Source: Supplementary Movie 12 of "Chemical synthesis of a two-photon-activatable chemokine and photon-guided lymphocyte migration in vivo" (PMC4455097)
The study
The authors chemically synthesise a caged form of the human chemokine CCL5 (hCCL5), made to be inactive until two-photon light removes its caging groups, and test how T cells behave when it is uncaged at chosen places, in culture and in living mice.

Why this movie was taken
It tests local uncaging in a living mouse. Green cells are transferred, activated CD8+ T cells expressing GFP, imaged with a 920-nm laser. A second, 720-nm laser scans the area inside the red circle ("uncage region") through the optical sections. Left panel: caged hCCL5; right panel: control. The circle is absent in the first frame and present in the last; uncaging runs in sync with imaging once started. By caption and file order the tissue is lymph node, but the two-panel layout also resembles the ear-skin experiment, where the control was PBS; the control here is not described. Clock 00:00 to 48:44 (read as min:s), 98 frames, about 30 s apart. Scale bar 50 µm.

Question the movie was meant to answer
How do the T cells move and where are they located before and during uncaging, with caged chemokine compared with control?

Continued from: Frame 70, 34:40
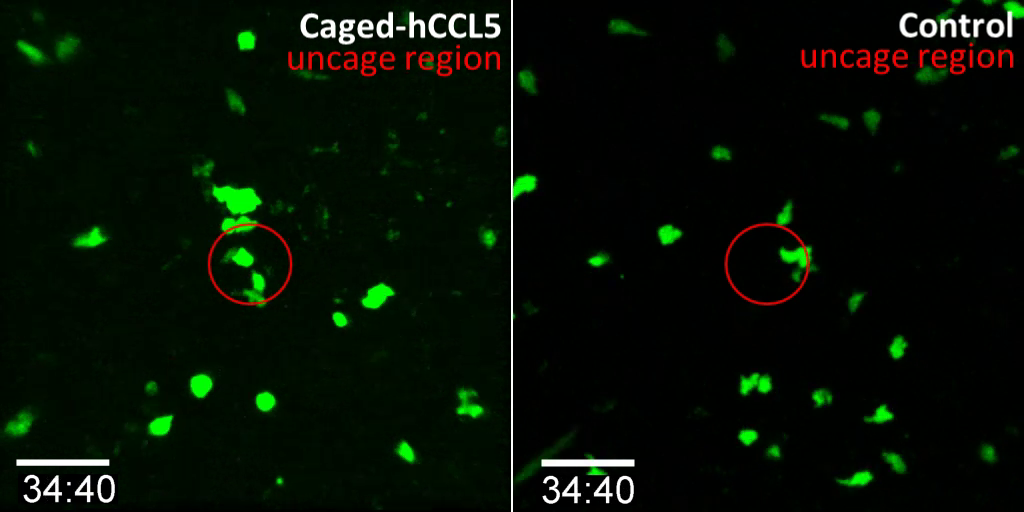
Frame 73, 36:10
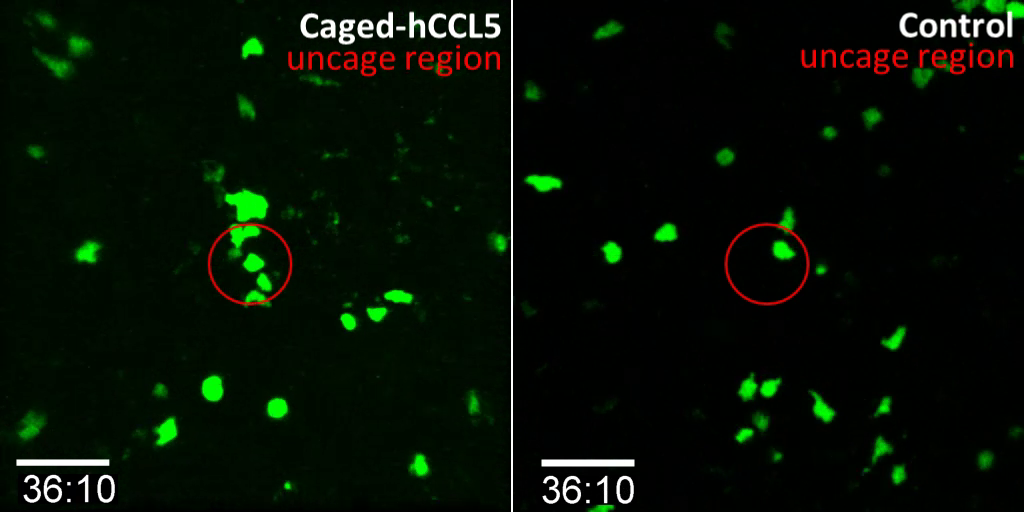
The caged-side T cells remain retained near the uncage region about 26 minutes into photorelease, and the flank cell now makes a genuine local reach. It pushes a lobe inward until it nearly touches the dim cell beside the bright inner cell, narrowing the gap noted at 32:39. CCR5-driven protrusion could explain this, as could ordinary probing or contact. Much of the chain's apparent entry is passive: round distant cells and the small speck shift the same 5–7 µm, so tissue is drifting under the fixed region, which may also smear the ligand source.

No newcomer arrives. The lobed mass on one flank separates into two cells by 35:40, confirming close contact rather than fusion.

In the control, the crescent cell compacts and advances about 7 µm inside, while its dim partner leaves the border and shrinks from view. A slender cell stays at the edge. One lasting visitor slightly narrows the persistence difference, but the caged-side group remains larger.

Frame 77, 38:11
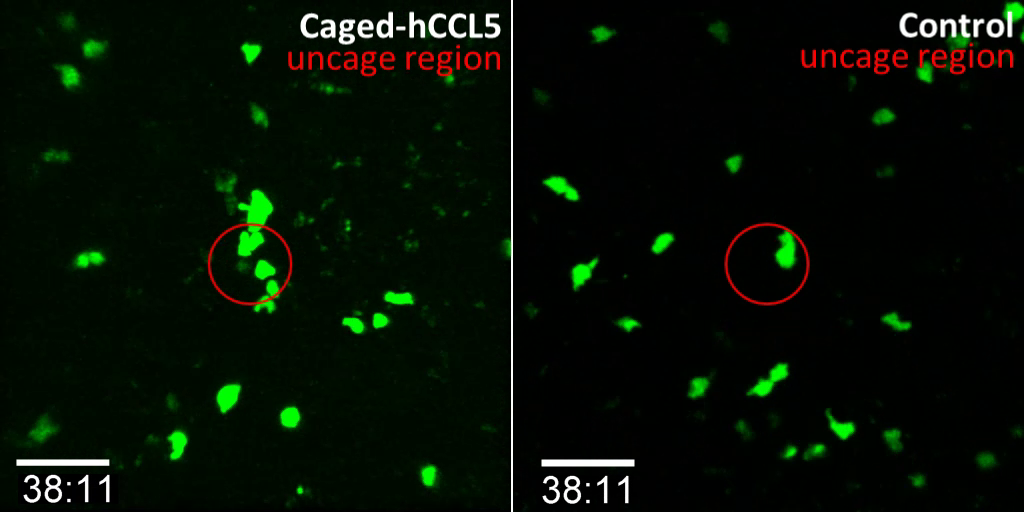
The caged-side T cells remain retained at the uncage region 28 minutes into photorelease, but without new recruitment. The chain's apparent inward shift of about 7–9 µm matches the two rounded cells below and the tiny speck, so tissue drift probably carries most of it. Active reshaping is smaller: the large outer cell narrows while keeping a side lobe, and the two lower cells stay in contact. Three neighbours on one flank hardly shift. Relative to the drift they could be edging toward the region by about 5 µm, but distant cells also shift unevenly, so this is weak evidence for CCR5-guided attraction.

The control makes the clearer entry. Its slender border cell crawls about 10 µm inward and presses against the resident cell until their bodies look joined, probably close contact. Meanwhile, another cell stretches and travels about 19 µm away, and a nearby visitor fades. Two control cells now occupy the region, so entry, contact and persistence can all occur without released hCCL5; the caged side retains only a larger group.

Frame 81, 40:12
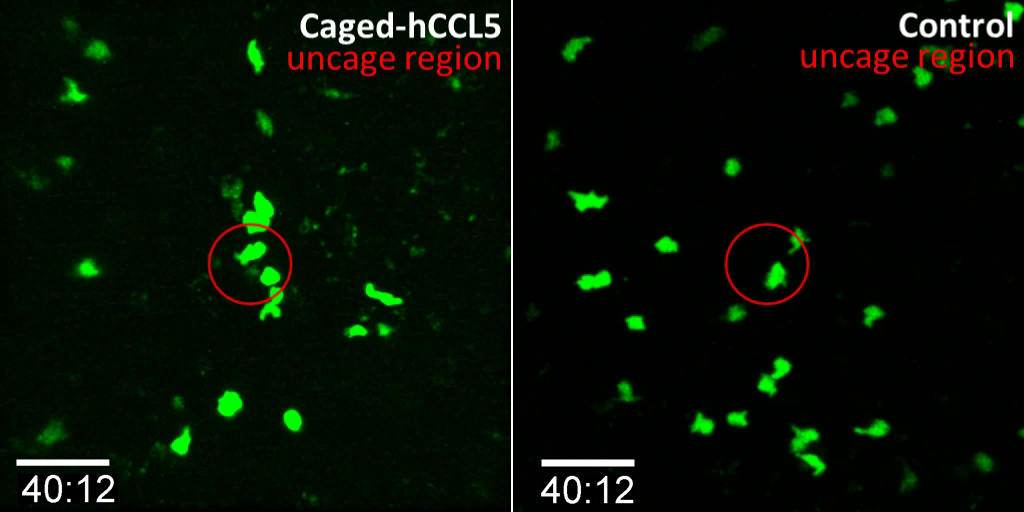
The caged-side T cells keep their chain at the uncage region 30 minutes into photorelease, but still without a clear recruit. The flank cell pulls free of the upper pair and compacts inside, about 6 µm inward, while most of the chain's smaller shifts could again be tissue drift. One neighbour stretches and moves about 8 µm toward the region, against that drift. This could be CCR5-guided chemotaxis, but its two companions do not follow and one dims, so ordinary crawling explains it equally well.

The joined control cells part within a minute, confirming brief contact. The brighter crawls about 13 µm to near the region's centre while the other withdraws to the border, thin and dim. Below, a faint cell brightens, another crawls about 19 µm away, and several crowd together. Even central occupancy therefore needs no released hCCL5; the caged side's distinction remains its larger, slow-moving group.

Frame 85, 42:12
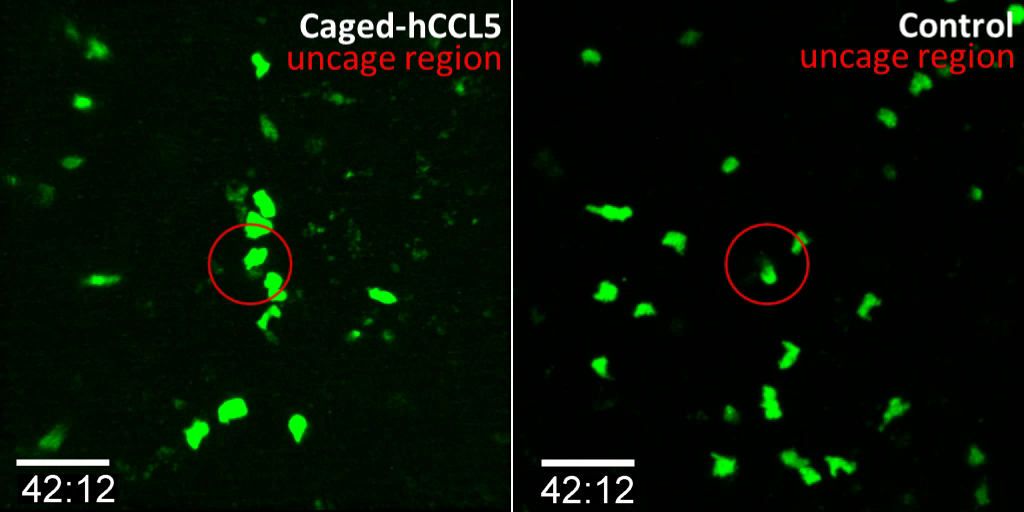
The caged-side T cells stay in their chain 32 minutes into photorelease, with no recruit entering the region. The inner cells become more compact, and most of the chain's 3–5 µm shift is shared with the rounded cells below and the tiny speck, so drift still explains it. Persistence without further accumulation could be a local hold, by CCR5 signalling or adhesion, but cells far from the region are nearly as slow, so a general loss of motility explains it as well. One lower cell does crawl about 9 µm, partly against the drift, but this brings it toward a rounded neighbour as much as toward the region. A distant flank cell stretches thin with only a small net advance.

The control region keeps its two cells, the inner one dimming and shrinking from view, probably by changing depth. A faint cell from below slips across the border by 41:12, then almost disappears, so this third visit is transient. Farther out, one cell crawls about 20 µm to join another, while a neighbour travels about 25 µm away. Control cells average about 6 µm/min against about 2 on the caged side, so the caged group's residence may largely reflect slow cells.

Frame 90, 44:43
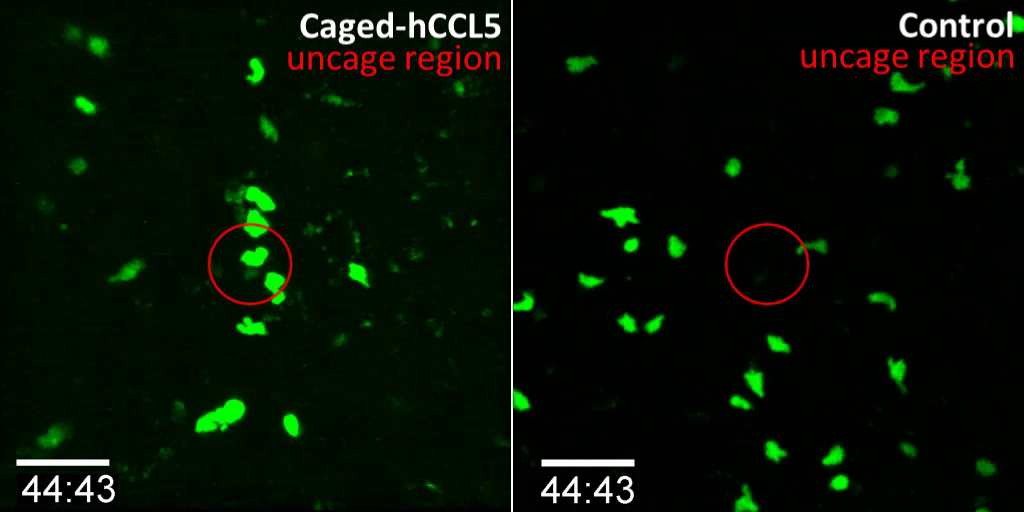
The caged-side T cells now give the best hint so far of distant attraction, about 34 minutes into photorelease. Two flank cells polarise and crawl toward the uncage region from opposite sides, by roughly 15 and 18 µm. Tissue drift cannot explain these opposed paths, and the inner chain barely shifts. CCR5-guided chemotaxis could, but both cells remain about 30 µm or more from the border, and two chance walks are also possible. Meanwhile, the lowest chain cell compacts, loses contact and flattens crosswise about 11 µm farther out, so the local hold is not absolute. Two cells well below the region also press together, again making contact outside it.

The control region loses its occupants: the inner cell fades almost completely by 43:43, probably by changing depth, while the border cell backs out about 9 µm, leaving a thin process at the edge. One lower cell edges closer as another crawls about 14 µm away. This restores the caged side's persistence advantage, though the field-wide slowing of caged-side cells since uncaging began remains a confounder.

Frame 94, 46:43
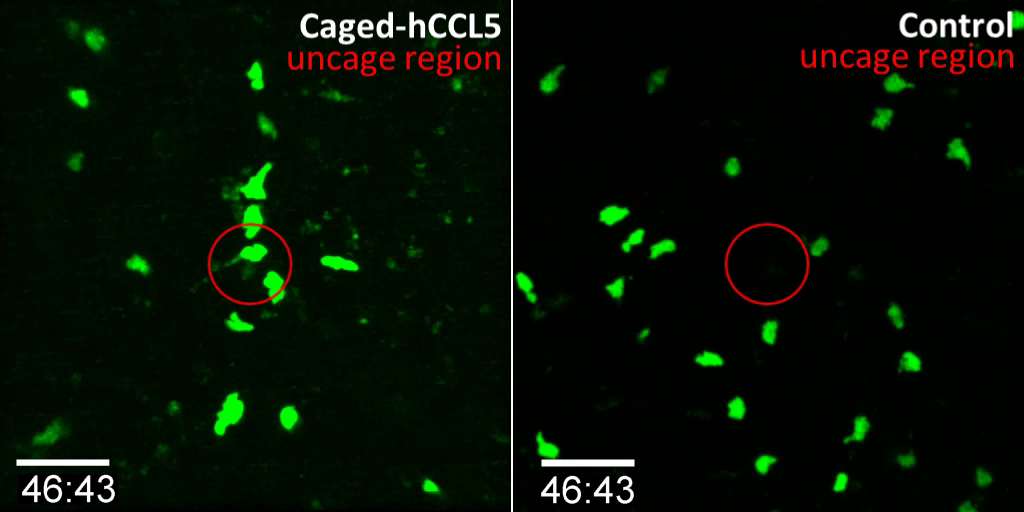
The caged-side T cells strengthen the hint of distant attraction about 36.5 minutes into photorelease, as both flank cells continue toward the uncage region. One stretches along its path and advances about 11 µm, its front now roughly 15 µm from the border; the opposite cell compacts after gaining about 6 µm and remains farther out. Their opposed paths persist against a slight shared drift of about 3 µm, which fits CCR5-guided polarisation, though two persistent random walks could look the same and neither has arrived.

The inner cell holds position but extends a thin process toward the empty half, while the outermost chain cell pushes a long protrusion away from the region and shifts with it, so ligand is not drawing every cell inward.

The control region stays empty: its border cell withdraws its process and rounds up outside. One lower cell approaches by about 8 µm, but another crawls about 27 µm, mostly sideways, and two others fade, probably by changing depth. Persistent motion therefore occurs here too, without matching convergence.

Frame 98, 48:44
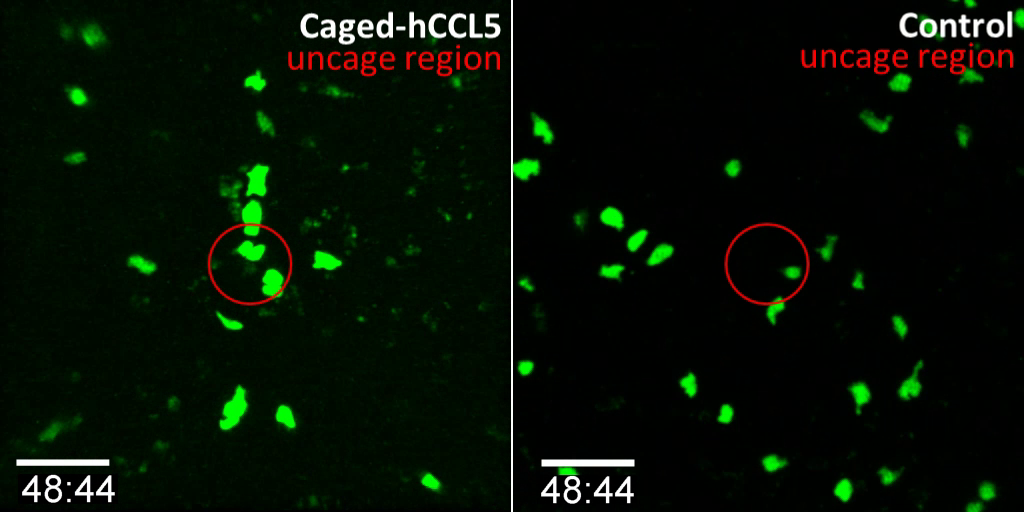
The caged-side T cells end the recording held at the uncage region, and the hint of distant attraction weakens, about 38.5 minutes into photorelease. One flank cell contracts and gains about 7 µm, its front still roughly 12 µm from the border. The opposite cell stretches but advances only about 3 µm, so neither has arrived. The inner cell withdraws its thin process, the outermost chain cell retracts its outward protrusion into a blocky body, and the lower cell thins sideways. These cells are still active but hardly displaced. Motility across the caged field is now at its lowest, about 1.5 µm/min against about 5 in the control, so slow crawling could explain their residence as well as CCR5-supported retention or adhesion.

The control now makes a comparable approach: the lower cell crawls another 12 µm until its tip crosses the border, while a cell brightens inside, probably arriving from another depth. Elsewhere a control cell travels about 26 µm. Overall, the movie supports a small, persistent cluster near released hCCL5, but not clear long-range recruitment.

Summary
Activated GFP-expressing CD8+ T cells crawl through living mouse tissue by protruding forward and contracting behind. From other work, CCR5 can bias this crawling toward CCL5, and light should make the caged ligand active only locally. Before uncaging (00:00 to about 10:00), cells on both sides moved at similar speeds, just over 4 µm/min, without shared direction. After the region was marked at 10:03, no immediate turn followed. Several caged-side cells edged closer by 16:34, and by 19:35 they occupied the region and its border while the control region was empty. They then formed a chain along one flank (28:08 to 30:09) and stayed nearby, still reshaping, to 48:44. Tissue drift contributed throughout: the caged tissue slid about 17 µm between 10:00 and 20:00, carrying lower cells toward the region, and moved again from about 33:00 to 42:00. Meanwhile caged-side cells slowed across the field, to about 2 µm/min, while control cells sped up to 5–6 µm/min. Two flank cells approached from opposite sides at 44:43 and 46:43 but never arrived. Control cells visited the region repeatedly, some staying several minutes, as at 38:11.

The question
The movie answers partly. Before uncaging, T cells were scattered, equally motile and undirected on both sides (00:00 to 09:02). During uncaging, a small caged-side group gathered and persisted: from 19:35 on, never fewer than two and usually three or four cells lay at the region, whereas the control averaged about one and was empty in roughly a quarter of frames. With drift removed, caged-side cells around the region moved slightly toward it over the first ten minutes, by about 3.5 µm per four minutes, but not clearly afterwards. This fits early local attraction, then retention. It does not show clear long-range recruitment, and at 48:44 the difference is small, about three caged-side cells inside or across the border against two controls. The field-wide slowing could itself prolong residence. Drift, depth changes, few cells, a background haze that appears only on the caged side with uncaging, and one field per condition prevent a firm conclusion.

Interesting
First, the caged-side cells line up: by 48:44 five or six form a file roughly 90 µm long, extending well beyond the region. They may share a stromal fibre or vessel, or adhere to one another. I am fairly sure of the alignment, unsure of its cause. Labelling stroma and vessels, and blocking integrins, would test it.

Second, caged-side cells slow by about half after uncaging begins, including cells over 80 µm from the region, yet many keep reshaping, so protrusion is uncoupled from displacement. Widely spread CCL5, failing blood flow or temperature, or light damage could cause this. My confidence in the slowing is high, in any cause low. CCR5-deficient cells transferred alongside, caged ligand without 720-nm light, and light without ligand would separate these.

Third, dim specks become more numerous beside the caged-side region (19:35 to 48:44), while the control's stay few. Some were already present before uncaging, and the whole caged panel brightens, so raised gain or background may explain much of this; cell fragments or autofluorescent phagocytes are alternatives. My confidence is low. Spectral imaging, a death dye and a macrophage label would help.

